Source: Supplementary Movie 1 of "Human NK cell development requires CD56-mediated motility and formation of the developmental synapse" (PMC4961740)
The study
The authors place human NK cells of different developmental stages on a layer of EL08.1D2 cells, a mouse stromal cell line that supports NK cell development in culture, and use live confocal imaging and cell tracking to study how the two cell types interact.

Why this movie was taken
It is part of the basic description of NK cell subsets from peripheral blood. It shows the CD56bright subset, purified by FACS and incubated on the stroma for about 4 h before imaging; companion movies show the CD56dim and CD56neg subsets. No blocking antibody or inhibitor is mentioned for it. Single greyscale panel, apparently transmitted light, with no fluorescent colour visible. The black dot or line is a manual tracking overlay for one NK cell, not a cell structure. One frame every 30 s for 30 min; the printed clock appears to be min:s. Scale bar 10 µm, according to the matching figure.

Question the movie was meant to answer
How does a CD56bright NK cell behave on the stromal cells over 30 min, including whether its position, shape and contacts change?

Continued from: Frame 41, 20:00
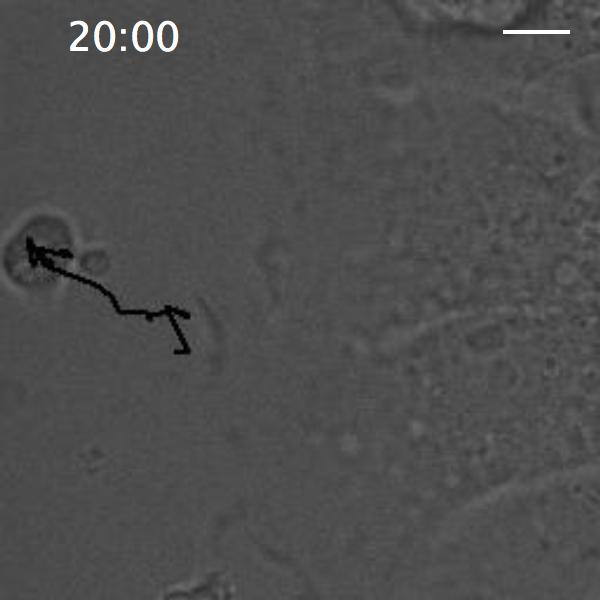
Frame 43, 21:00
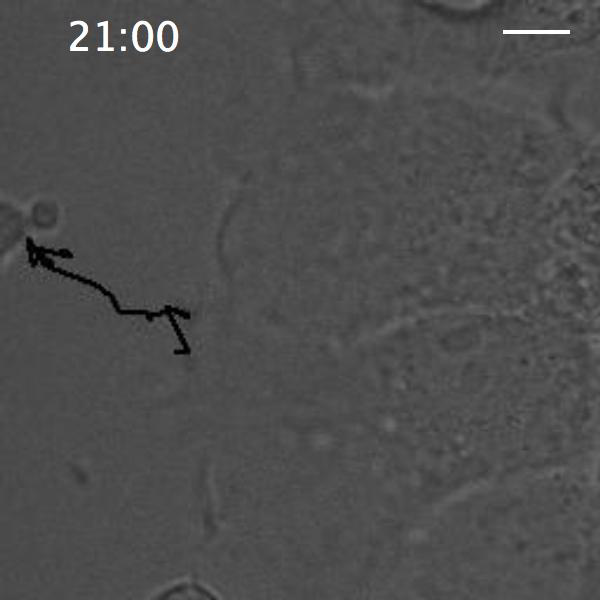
The CD56bright cell breaks out of its in-place remodelling and crawls again, tail and all. It first shifts about 2 µm along the stromal margin as a compact body. Over the next 30 s its visible rear edge retreats about 4 µm farther from the granular stromal body, even after allowing for roughly 3 µm of drift in the same direction. The front leaves the field, so renewed protrusion there is inferred.

The knob remains on its neck but moves about 7–8 µm relative to the stroma, and the rear behind it narrows to a wedge. It has therefore left the place where it lay at 20:00. This supports a uropod carried with the body, with at most intermittent adhesion, probably drawn along by myosin contraction. The track does not change and misses this movement.

Curved ridges now mark the thin stromal margin about 25 µm from the knob, so contact there looks unlikely. Another cell's ragged edge, at the field border, becomes a smooth dome, which could be rounding or simply more of it entering view.

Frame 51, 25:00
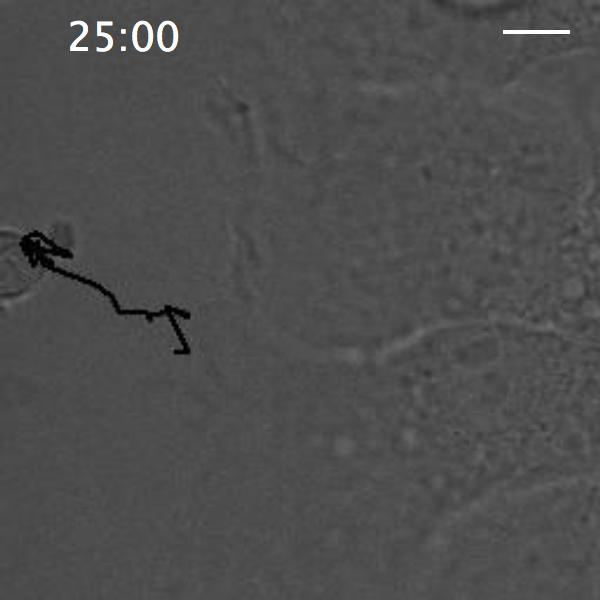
The CD56bright cell does not sustain the breakout seen at 21:00. Allowing for stromal drift, its rear moves back about 4 µm toward the stroma by 22:30 and about 5 µm by 24:00, when a compact body roughly 10–11 µm across is almost wholly in view. It then withdraws by a similar amount within the last minute. The remaining offset is perhaps 3 µm along the margin. Fleeting protrusions countered by cortical contraction would explain this, although the front is again partly hidden.

The knob stays beside the body. It swings about 4 µm toward the stroma between 23:30 and 24:30 and lags as the body withdraws, then blurs, ending within about 2 µm of its place at 21:00. Such lagging again fits a mobile, intermittently adhesive uropod. The track's jump of about 5 µm at 21:30 mostly catches up with the movement it had missed.

The thin stromal margin redraws its ridges within 30–60 s: a wavy line about 25 µm long breaks into hooks and branches. Repeated rearrangement favours real membrane ruffling, with focus contributing, but the ridges stay roughly 25 µm from the knob, so visible contact remains unlikely.

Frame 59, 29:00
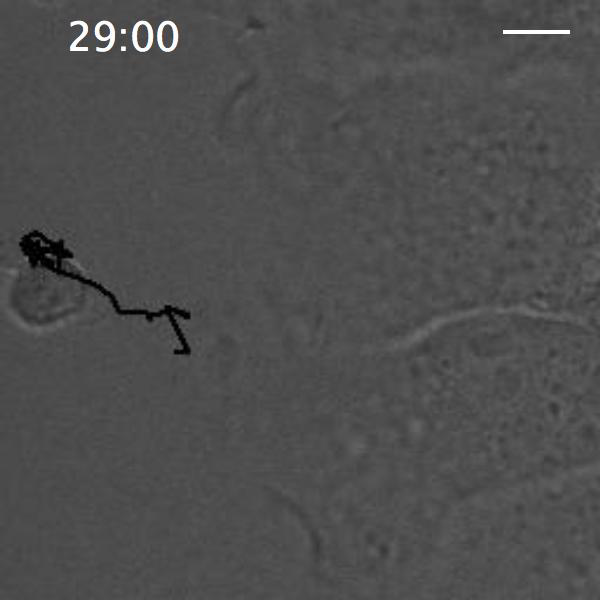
The CD56bright cell turns back toward the stroma, but as another short excursion rather than sustained crawling. By 26:30 it has extended a blunt lobe about 5 µm toward the stroma. This becomes a wedge along the margin by 27:00, a spindle pointed toward the stroma at 28:00, and a rounded body of 10–11 µm by 28:30. By 29:00 it is angular again, with a short outer spur. After allowing for about 2 µm of drift, the body has shifted roughly 4–5 µm stromaward and a similar distance along the margin. Brief actin protrusion followed by cortical contraction probably explains this.

The knob moves to the far side of the body along the margin by 25:30 and stays there on a neck until 27:30. By 28:30 it has swung to the outer side, away from the stroma, and at 29:00 at most a trace remains at the field edge. A tail that ends up ahead of the body relative to the stroma shows that polarity is not fixed. The track barely registers the body's shift.

The free stromal margin keeps reforming short ridges, while the border with the neighbouring stromal cell stays continuous. That contrast fits ruffling at the free edge. The nearest ridges lie about 17–20 µm from the NK cell at 27:00–28:30, a little closer than before.

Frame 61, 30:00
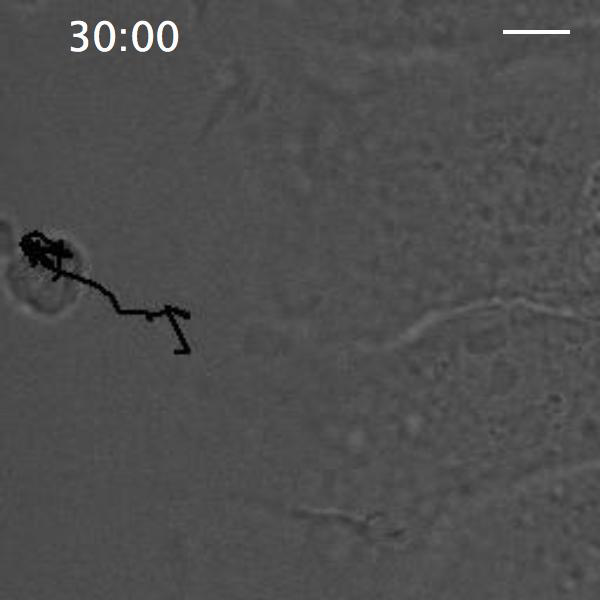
The CD56bright cell ends the movie still remodelling, in another short excursion rather than a new run. By 29:30 it has smoothed from an angular body into an oval about 12 by 9 µm, with its centre moving only about 1 µm beyond stromal drift. By 30:00 it has swelled into a rounded outline about 12–13 µm across, and its centre has shifted roughly 3 µm beyond drift, mostly back along the margin. Cortical contraction followed by renewed spreading probably explains this. A dark lobe abuts the cell's outer side at the field edge, close to where the knob was last clear at 28:30, so it is probably the knob, although another cell entering cannot be excluded.

The free stromal margin again redraws its ridges, while the neighbouring-cell border persists. The ridges remain over 20 µm from the NK cell.

Over 30 min, the cell's centre ends about 20 µm from its starting place on the stroma, almost all of it away from the granular stromal body; the track's net displacement happens to be similar. The main outward run came between 03:30 and 08:00; constant reshaping with little lasting travel followed. The cell is therefore active but mostly confined, and stromal contact was never resolved.

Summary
The CD56bright NK cell behaves as a soft, polarisable crawler. Its body reshapes within 30 s, probably through actin protrusion and myosin contraction, while a knob or tail, probably a uropod, lags and swings around it. Until about 03:30 it remodels almost in place, within a few micrometres of the band where the free stromal margin later shows its ridges. Between 03:30 and 08:00 it crawls away from the granular stromal body in stretch-and-contract steps, pausing at 06:00 and bringing its tail along; drift-corrected, its centre covers about 20 µm by 07:00, or 5–6 µm/min. From 08:30 it turns, spreads and contracts with little lasting travel. It is compact and weakly polarised at 15:30, briefly two-lobed at 17:30 and 19:30, breaks outward at 21:00 but does not sustain it, and drifts back toward the stroma by 29:00. It ends rounded, about 12–13 µm across. The stroma stays spread, and its free margin repeatedly forms and loses ridges, probably ruffles, within one narrow band, so the widening gap comes mainly from the NK cell. Focus changes and drift of up to about 3 µm per frame blur the finer movements.

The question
The movie answers this partly. Shape clearly changes throughout: compare the two-lobed cell at 00:00, the tailed dome at 05:30, the broad rear lobe at 16:00 and the rounded cell at 30:00. Position changes mainly from 03:30 to 08:00, and the cell's centre ends about 20 µm from its start relative to the stroma. It then stays mostly confined. In other work on this stroma, NK cells showed non-directed migration with intermittent arrest, averaging about 1 µm/min (PMC13564093), which resembles this run followed by confinement. Several turns happen with the front outside the field, as at 09:00, so speed and direction are then uncertain. Contact is not resolved: the cell starts close to the stromal margin, visible ridges are about 15 µm behind its tail by 06:00 and mostly 15–30 µm away afterwards, but an unseen thin sheet could lie beneath the cell. One cell cannot represent the subset.

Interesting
1. The rear knob survives shortening, swinging and hidden intervals (05:30, 09:00, 16:00) and probably ends on the outer side at 30:00. It may be a uropod, a rear structure that in T cells is rich in CD44 and ERM proteins and needs Rho signalling for its extension and for rear detachment (PMC2808253). In a companion movie of a tethered CD56bright cell, the tail tip mostly stays beside the same stromal granules while the body swings; here the knob travels with the body, so a lasting stromal anchor is unlikely. I am moderately confident, though continuity through the hidden intervals is assumed. Live F-actin and CD44 or ezrin labelling with adhesion imaging could test this, as could myosin inhibition.

2. The cell switches from a directed run to confined remodelling after about 08:00. This could reflect unstable polarity, or a change in substrate or stromal cues once it has left the margin. The switch is fairly clear; its cause is unknown. Tracking many drift-corrected cell centres in a wider field, with a membrane dye on the stroma, would show whether switching follows stromal edges.

3. The free stromal margin keeps redrawing its ridges while a neighbouring-cell border persists (compare 09:00, 16:00 and 30:00). Cell–cell contact may suppress ruffling there. I have low to moderate confidence because focus varies. Fluorescent stromal membrane or actin imaged in z-stacks, with and without NK cells, would separate ruffling from focus and reveal any NK influence.

